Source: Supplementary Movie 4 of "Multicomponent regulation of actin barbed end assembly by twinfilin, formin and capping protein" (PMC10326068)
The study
The authors use purified proteins and TIRF microscopy to study how formin (a polymerase), capping protein (CP) and twinfilin (a depolymerase) act at the barbed end of actin filaments. There are no cells in this movie.

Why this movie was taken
It is the three-colour single-molecule experiment with formin and CP, without twinfilin. Filaments were started from actin, profilin and labelled formin in a conventional flow cell, then exposed to profilin-actin with labelled CP. It is a single merged panel: actin (Alexa-488; rabbit muscle, 15% labelled, 0.5% biotinylated) is cyan, formin 649-mDia1 (mouse) is magenta, and 549-CP (mouse, 10 nM) is yellow. Actin is 0.5 µM and profilin 1 µM. The filament followed has formin at its barbed end at the start. Coloured arrowheads were added by the authors; the magenta one marks the formin. Frames are 4 s apart; the printed clock (min:s) runs from 00:00 to 08:48. Scale bar 3 µm.

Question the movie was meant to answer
How do the formin and CP signals at the barbed end, and the growth of the filament, behave over time when both proteins are available?

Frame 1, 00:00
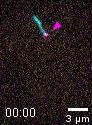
A single actin filament is carrying an mDia1 formin dimer at its barbed end, the fast-growing end where assembly is decided. From other work, formin's FH2 domains encircle this end and step onto each incoming subunit, so the formin stays attached as the filament elongates, while its FH1 arms, when present, collect profilin-actin and speed its delivery. Profilin also suppresses spontaneous nucleation and pointed-end growth, so nearly all elongation should occur at the formin-bearing end. CP does the opposite, binding the barbed end tightly and stopping subunit addition. The two were long thought to exclude each other, but other studies show they can briefly share an end as a paused "decision complex", in which each weakens the other's hold. With 10 nM CP supplied, the experiment asks whether CP must wait for formin to leave or can join it, and what growth does meanwhile.

At the start, the filament is about 3.3 µm long, roughly 1,200 subunits, and formin signal sits at one tip, identifying that end as barbed. No separate CP signal is evident there, although the overlap of actin and formin signals could hide a weak one. The end is therefore probably formin-bound and competent to grow, but one frame cannot show elongation.

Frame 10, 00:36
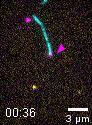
The formin is working as a processive polymerase. The filament has roughly doubled, from about 3.3 to 6.5 µm, and the mDia1 signal has moved outward with the growing tip while the opposite, pointed end stayed in place. This confirms that the barbed end was competent to grow. Growth is nearly steady at about 0.09 µm/s, or some 30 subunits per second. A bare barbed end at 0.5 µM actin would be expected to add only about 5, so FH1 arms are probably feeding profilin-actin to the end.

CP is present but has not stopped assembly. Its signals appear briefly on the surface, near the pointed end at 00:16 and about 1 µm behind the tip at 00:32, and none persists at the barbed end. These are probably nonspecific landings. In other work, CP at 10 nM caps free ends within tens of seconds, so formin is probably slowing its access, though one filament cannot prove this. The separate formin spot beside the pointed end is probably also a surface landing.

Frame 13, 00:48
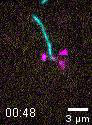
The formin is still at the barbed end, but elongation may be slowing. The filament lengthens from about 6.5 to 7.2 µm by 00:44 and gains nothing measurable by 00:48. The 12 s average, roughly 0.05 to 0.06 µm/s, is below the earlier rate. Because the free tip swings and blurs, this could be measurement scatter or a brief pause.

The mDia1 signal follows the tip through 00:44, then looks fainter and slightly to one side at 00:48, probably because the tethered end moves in and out of the TIRF field. No distinct CP spot lasts at the tip, although overlapping actin and formin could hide a weak one, so a decision complex cannot be called yet.

Apart from the authors' arrowhead, two formin spots flank the tip only at 00:48, too far away to be on the barbed end. They are probably unbound dimers touching the surface, like the one near the pointed end, which was gone by 00:40.

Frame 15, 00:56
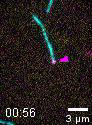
The mDia1 formin is still riding the barbed end and the filament is still elongating, though recent growth looks uneven. Length barely changes between 00:48 and 00:52, then rises to between 7.6 and 7.8 µm by 00:56. Since 00:44 the gain is only about 0.5 µm in 12 s, near 0.04 µm/s and under half the opening rate. A slowdown is becoming more likely, although tip swinging still makes single steps uncertain; renewed extension argues against stable capping.

The formin signal is compact at the tip again, so its faintness at 00:48 was probably the tip moving out of focus rather than formin leaving. The pale tip needs only overlapping actin and formin, so it is not evidence of CP. CP appears at 00:52 only well away from the filament and is gone by 00:56, consistent with transient surface landings. The two formin spots that flanked the tip at 00:48 are gone by 00:52, as expected for dimers touching the surface briefly.

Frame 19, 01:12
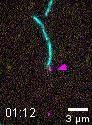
The mDia1 formin is still driving elongation, but growth comes unevenly, and the slow stretch is too large to be tip swing alone. The filament gains only about 0.5 µm between 00:44 and 01:04, near 0.03 µm/s or about 10 subunits per second, and stays near 7.7 µm from 00:56 to 01:04. By then it is about 1.3 µm shorter than steady growth at 0.09 µm/s would have made it. It then adds about 1 µm by 01:12, so the last 8 s reach at least the original rate.

The formin sits at full brightness on the visible end at 01:00 and 01:04, so a hidden stretch of filament beyond the tip is unlikely and assembly probably did slow. A brief visit by CP is one possible cause, but the CP share of the tip signal is no higher than during earlier growth; only an unlabelled CP would escape that test. Resumed growth rules out stable capping through this interval.

At 01:12 both actin and formin blur at the tip, so the free end has probably moved or lifted rather than lost its formin. Formin spots away from the filament are probably surface-bound dimers.

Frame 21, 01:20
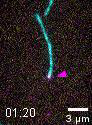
The mDia1 formin is still bound at the barbed end and is now elongating the filament faster than before, with no sign of a stop. Length rises from about 8.8 to 10 µm over these 8 s, and the formin signal moves outward with the tip. The rate, near 0.15 µm/s, is only partly due to the end having been blurred at 01:12: the filament has grown at close to 0.14 µm/s since 01:04. The slow stretch before 01:04 left a deficit of about 1.3 µm, and this faster growth is now making it up, so speed itself varied and tip motion is not a sufficient explanation. What sets the speed is not reported; changing friction on the tip or formin, or an unseen CP visit, are guesses.

The formin signal is compact again at 01:16 and 01:20, supporting the idea that the blur was movement and not dissociation. The pale tip still needs only actin plus formin, and continued growth argues against stable capping.

The pointed-end segment swings and straightens by 01:20, so it is probably free to pivot about a tether farther along the filament.

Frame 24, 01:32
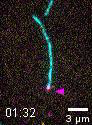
The mDia1 formin is still elongating the filament, from about 9.9 to 11.6 µm in 12 s. The pointed-end segment swings only slightly, so the gain is at the barbed end. Growth has held near 0.15 µm/s, some 55 subunits per second, since 01:04. That is fast: mDia1 adds about 45 subunits per second at twice this actin concentration in other work (PMC4660058). By 01:32 the length is back where steady growth at 0.09 µm/s from the start would have put it, so the slow stretch and this burst cancel out. A temporary drag on the end followed by catch-up would fit, but that is a guess.

The formin signal spreads to one side of the tip at 01:24 and 01:28, then condenses by 01:32, again more like movement of the free end than dissociation. CP appears away from the filament at 01:24 and beside its shaft at 01:28, each time briefly, consistent with surface landings. At 01:32 a small mixed signal lies at the extreme tip. It could include CP overlapping formin, but tip motion between channel exposures could also produce it, so arrest or persistence must decide.

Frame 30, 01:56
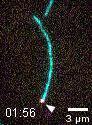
CP has probably now joined the mDia1 formin at the barbed end, forming the decision complex raised at the start. Until then formin keeps the end growing, from about 11.5 to 13.5 µm over 24 s. That is roughly 0.08 µm/s, near the original rate and slower than the preceding burst; the sharp bend at 01:52 changes the tip's position without shortening the filament.

At 01:56 the tip signal becomes brighter, more compact and whiter than the bluish or pinkish overlap seen before, as expected if CP adds to actin and formin. The authors' arrowhead also changes here, probably marking co-occupancy. If so, CP did not need formin to leave first. Growth up to this frame fits such recent arrival; arrest in the next frames would confirm a paused end.

The mixed signal at 01:32 was not stable capping, because growth continued. CP beside the shaft at 01:36 was gone by 01:40, so it was probably another surface landing.

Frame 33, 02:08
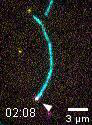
CP now appears to have stopped the mDia1-bound barbed end, as expected for the paused decision complex. The filament stays near 13.7 µm from 01:56 through 02:08, with any change within measurement scatter, whereas growth at the earlier 0.08 to 0.09 µm/s would have added about 1 µm. The tip moves sideways because the tethered shaft bends, not because subunits are added.

The bright mixed signal stays on that tip in every frame and follows its swings, so it belongs to the filament and is not a surface landing. Overlap alone does not prove three proteins, but arrest argues for CP and the pinkish fringe, clearest at 02:04, argues that formin remains. CP has probably blocked subunit entry while formin's FH2 ring stays attached, perhaps with a weakened hold. Which protein leaves first is still open.

The two CP spots at 02:08 lie off the filament, including the one near the pointed end, and are probably surface landings.

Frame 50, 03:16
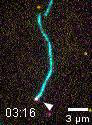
The barbed end remains stalled, with mDia1 and CP probably still sharing it, so the decision complex has now lasted about 80 s. The filament is still near 13.7 µm at 03:16, whereas growth at 0.08 to 0.09 µm/s would have added nearly 6 µm since 02:08. Even a brief release of CP to let formin resume elongation should have left a detectable gain, so CP has probably blocked subunit entry throughout.

The formin part of the tip signal stays near its growth-phase strength and the CP part stays raised, so neither protein has visibly left. The clearest view comes at 02:44, when the end swings and the formin signal appears about 0.6 µm beside it while CP stays with actin at the tip. Because the formin is back on the end at 02:48 and its total signal never rises, this is probably the end moving between channel exposures rather than formin leaving or a second dimer landing. Although each protein should weaken the other's hold, dissociation can evidently still take longer than a minute.

The pointed-end segment swings against the neighbouring filament at 02:32 but is separate by 02:36, so the two did not anneal.

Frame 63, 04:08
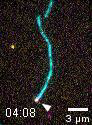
The barbed end is still stalled, with mDia1 and CP probably still bound to it together, so the decision complex has now lasted about 130 s. The filament remains near 13.7 µm, although another 52 s of growth at the earlier rate would have added over 4 µm. Profilin-actin is presumably still available, so the block most likely lies at the end itself.

The mixed signal stays compact at the tip, and its formin and CP parts hold steady, so neither protein has clearly left. Another CP molecule sits just beside the tip from 03:32 to 03:48 and one touches the shaft at 03:44, without altering growth, as expected for surface landings. One CP well away from the filament stays from 03:48 through 04:08. Surface binding is therefore not always brief, and the growth arrest is stronger evidence for capping than persistence alone.

A formin signal on the shaft at 03:52 is gone by 03:56 while the tip keeps its own formin, so this is probably a different dimer making a passing contact.

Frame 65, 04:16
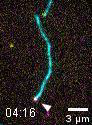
The decision complex still holds the barbed end: mDia1 and CP probably remain there together, about 140 s after CP first seemed to join. The filament stays near 13.7 µm, whereas 8 s at its earlier rate would have added roughly 0.7 µm. The mixed signal remains compact on the tip at 04:12 and 04:16, still with a faint pinkish edge, so neither protein has clearly left. The shaft and pointed-end segment bend slightly, as expected for a filament held at only a few points.

At 04:16 a CP signal appears at the nearby end of the neighbouring filament. CP could be capping that end if it is barbed, but its polarity is unknown and one frame cannot exclude a surface landing. The long-lived surface CP looks dimmer at 04:16, a change only slightly beyond its usual flicker and a reminder that a fading signal in one frame at the tip would not by itself prove dissociation.

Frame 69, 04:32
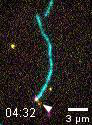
The decision complex still blocks the barbed end, with mDia1 and CP probably both bound about 155 s after CP first seemed to join. The filament stays near 13.7 µm, although 16 s at its earlier rate would have added about 1.4 µm. The mixed signal remains on the tip throughout, and its pinkish edge at 04:28 and 04:32 again favours continued formin occupancy.

At 04:32 a CP lands beside the shaft, and a weaker orange signal appears just beyond the tip. The latter could be CP alone or near a formin, but the tip keeps its own bright signal, so this is probably a separate surface landing and not a protein leaving the end.

CP is gone from the neighbouring filament's end by 04:20, which argues against stable capping there. The long-lived surface CP is bright again by 04:24, so its label flickers without being lost.

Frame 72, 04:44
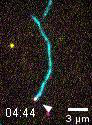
The decision complex still holds: mDia1 and CP probably remain together on the barbed end about 170 s after CP first seemed to join. The filament stays near 13.7 µm, whereas 12 s at its earlier rate would have added about 1 µm, so subunit entry is still blocked. The tip keeps a compact signal in which actin, formin and CP appear to overlap. The formin-tinted edge is less obvious at 04:44, but the mixture has not shifted lastingly toward actin plus CP, so there is no sign that formin has left.

The signal just beyond the tip is gone by 04:36 while the tip stays bright, which supports a passing molecule and not a component lost from the complex. A weak CP signal beside the pointed end at 04:36 is gone by 04:40, as expected for another brief landing. The pointed-end segment only swings about its tether, without measurable growth or shortening.

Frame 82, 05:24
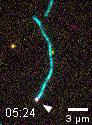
The decision complex still holds the barbed end, with mDia1 and CP probably both bound about 210 s after CP first seemed to join. The filament remains near 13.7 µm, whereas 40 s at its earlier rate would have added about 3.5 µm, so there is no sign that CP released long enough for formin to resume elongation. The tip keeps its compact mixed signal, with a faint formin-tinted edge at several times including 05:24, so neither protein has clearly left.

The filament is not measurably shortening either. Any slow subunit loss at the pointed end, which profilin cannot replenish, would probably be too small to see here.

Several CP molecules land around the filament at 04:56 and are gone by 05:04, and another sits beside the shaft at 05:24. The long-lived surface CP has now been visible for about 90 s, showing that one label can last that long. A surface formin near the tip, present at 04:44, is gone by 05:12, through detachment or bleaching.

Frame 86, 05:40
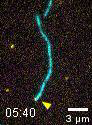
The mDia1 formin has probably just left the barbed end, leaving CP to cap it alone. Through 05:36 the tip keeps its whitish, faintly pinkish mixture of actin, formin and CP; at 05:40 the formin contribution drops and the tint shifts toward CP plus actin. The authors' arrowhead also changes to the CP marker here. If this is right, the decision complex lasted about 220 s and resolved toward capping, with CP displacing the formin or simply outlasting it. In other work, CP alone can hold an end for many minutes.

The filament stays near 13.7 µm, so assembly remains blocked during the handover. One frame cannot exclude bleaching or blinking of the formin label; continued absence of formin signal would favour loss but not rule out bleaching.

A second CP appears just beyond the tip at 05:28 and is gone by 05:32, while the mixed tip signal persists, so that was probably a surface landing, not the trigger.

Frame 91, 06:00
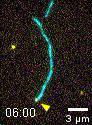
CP still caps the barbed end, now almost certainly without formin. The formin part of the tip signal, which held steady through the decision complex, fell in one step at 05:40 and stays low in every frame to 06:00, no stronger than overlapping actin and CP labels would give. The pale tint seen between 05:44 and 05:56 is therefore flicker of actin plus CP and not a return of formin. The CP part remains clearly above that of the actin shaft, so CP has stayed.

Sudden, lasting loss fits dissociation. Bleaching of the label cannot be excluded from one molecule, but in other work loss of mDia1 signal from this complex was almost always dissociation (PMC4660045), and one surface-bound formin in this field stayed visible for about four minutes. In that study formins displaced by CP often slid along the filament; none is seen on the shaft here, so this one probably went straight into solution.

The filament remains near 13.7 µm, whereas formin-driven growth would have added about 1.7 µm in 20 s. A bare end might have added only about 0.3 µm, so the persistent CP signal is the better evidence that CP has not released.

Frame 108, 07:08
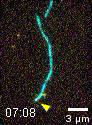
CP, now without detectable formin, still caps the barbed end, and the longer interval makes that case stronger. The filament remains near 13.7 µm after another 68 s. Formin-driven elongation would have added about 6 µm, and even a bare end adding about 5 subunits per second should have gained roughly 0.9 µm. Loss of formin alone therefore cannot explain the arrest; something must still be blocking subunit entry, and CP is the protein still seen there.

The CP part of the tip signal stays level throughout, including 07:08, and the formin part stays at the low level reached at 05:40. Such long residence is expected once formin has gone: in other work CP leaves formin-bound ends about ten times or more faster than free ones, where it holds for over an hour (PMC4660058).

CP signals near the pointed end at 06:12 and 06:56 are probably brief landings, and the one beside the shaft at 07:08 is too far from the tip to be the capping molecule leaving without displacement. The pointed-end segment only swings.

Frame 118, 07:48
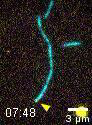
A short new filament has grown from an mDia1-bound end beside the capped one, showing that the supply of profilin-actin still supports assembly. A small actin signal overlaps formin at 07:28; by 07:36 it is a short filament with formin at one end, and by 07:44 it is about 2.5 µm long. Its far end stays in place while the formin-bearing end moves outward at about 0.12 µm/s, similar to or slightly above the original formin-driven rate. Formin may have nucleated it here, or a tiny filament may have drifted in and been tethered. The formin signal halves at 07:44 and is faint by 07:48, when the filament adds nothing measurable, so formin may be leaving as fast growth ends, although bleaching or tip motion is possible.

The original filament stays near 13.7 µm, although formin would have added over 3 µm in 40 s. This supports my earlier inference that the block lies at its own barbed end. Its tip signal persists at the same CP level within scatter, so CP is probably still bound. The very bright CP signal far from its tip is probably an aggregate.

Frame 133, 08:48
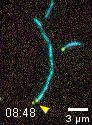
CP probably still caps the original filament when the movie ends. The filament remains near 13.7 µm, extending the arrest to almost 7 min, and the tip carries a clear CP-tinted signal at 08:48. A second spot just beyond it is probably another CP touching the surface, because this end has hardly moved for minutes. Taken together, the filament supports formin-driven growth, then CP joining formin in a paused complex of about 220 s, then loss of formin signal in one step between 05:36 and 05:40 with CP retained.

The short neighbouring filament has stopped: it gains at most about 0.2 µm in 60 s, where even a bare end should add roughly 0.8 µm. Its formin signal is gone from 07:52, so fast growth ended as formin was lost, but loss alone should have left a slowly growing bare end. CP sits just off its opposite end from 08:24 to 08:36, where it should not cap, and reaches its formerly formin-bearing end only at 08:44 and 08:48, after the stall. An unlabelled CP or surface sticking might explain the earlier arrest. Its earlier growth shows assembly-competent actin only until about 07:48.

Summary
MDia1 formin stays on the barbed end while profilin-actin adds subunits there; CP blocks that addition. Here formin rides the growing tip from 00:00, and the filament lengthens from about 3.3 µm to 10 µm at 01:20 and 13.7 µm by about 01:56. That averages 0.09 µm/s, or some 33 subunits per second, which is faster than expected for a bare end and consistent with FH1-assisted delivery.

At 01:56 CP probably joins the formin-bound end, and growth stops: the CP part of the tip signal roughly doubles while the formin part stays as strong as before. This state and the arrest last about 220 s, as expected for the paused decision complex known from other work. Between 05:36 and 05:40 the formin part drops in one step and does not return, while CP stays. The tip, whitish at 04:08 and 05:24, is CP-tinted at 08:48, and length is still near 13.7 µm. A second filament grows beside it until about 07:48, so the supply of profilin-actin was still able to support assembly nearly six minutes into the arrest.

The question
The movie answers the question for this one filament. Growth is clear: formin-bound elongation from 00:00 to 01:56, including 01:20, then no measurable growth through 08:48. The signals support the order formin alone, formin plus CP, then CP alone, so CP need not wait for formin to leave. Co-occupancy rests on the unchanged formin level after CP arrives (04:08, 05:24) together with the arrest, and on 02:44, when the end swings between exposures and formin appears beside a CP-bearing tip. Formin loss is well timed, and its suddenness fits dissociation, which other work found to explain nearly all such losses (PMC4660045); bleaching cannot be excluded for a single molecule. CP retention rests on the steady late tip signal, the 08:48 frame and the absence of even bare-end growth. One filament cannot give rates or show how often formin, rather than CP, leaves first.

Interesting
1. Formin-driven growth is uneven: near 0.03 µm/s from 00:44 to 01:04, then about 0.15 µm/s to 01:32, which brings the length back to its original trend. The deficit, about 1.3 µm, is well beyond measurement scatter, so I am fairly sure of the speed change but not its cause. No labelled CP rise accompanies the slow stretch; unlabelled CP, surface friction or formin gating remain possible. Flow-straightened filaments, with and without CP, would test it.

2. The second filament loses its formin signal and stops growing at about the same time, 07:44 to 07:52, yet CP is distinct at its formerly formin-bearing end only from 08:44. A bare end should have kept growing slowly, so unlabelled CP or surface sticking may have stopped it first. I am moderately sure of the stall, not its cause. Separate-channel traces, a measured CP labelling fraction and CP-free controls would help.

3. CP joined this formin-bound end after about 2 min, although a published rate for CP binding formin-bound ends predicts about 8 min at 10 nM, against some 8 s for a free end (PMC4660058). A single random arrival can easily be that early. The complex then lasted about 220 s, close to the reported mean of 171 ± 24 s for complexes ending in mDia1 loss (PMC4660045). Unlike many formins in that study, this one was not seen sliding along the filament afterwards. Timing many ends at several CP concentrations would show whether this one is typical.

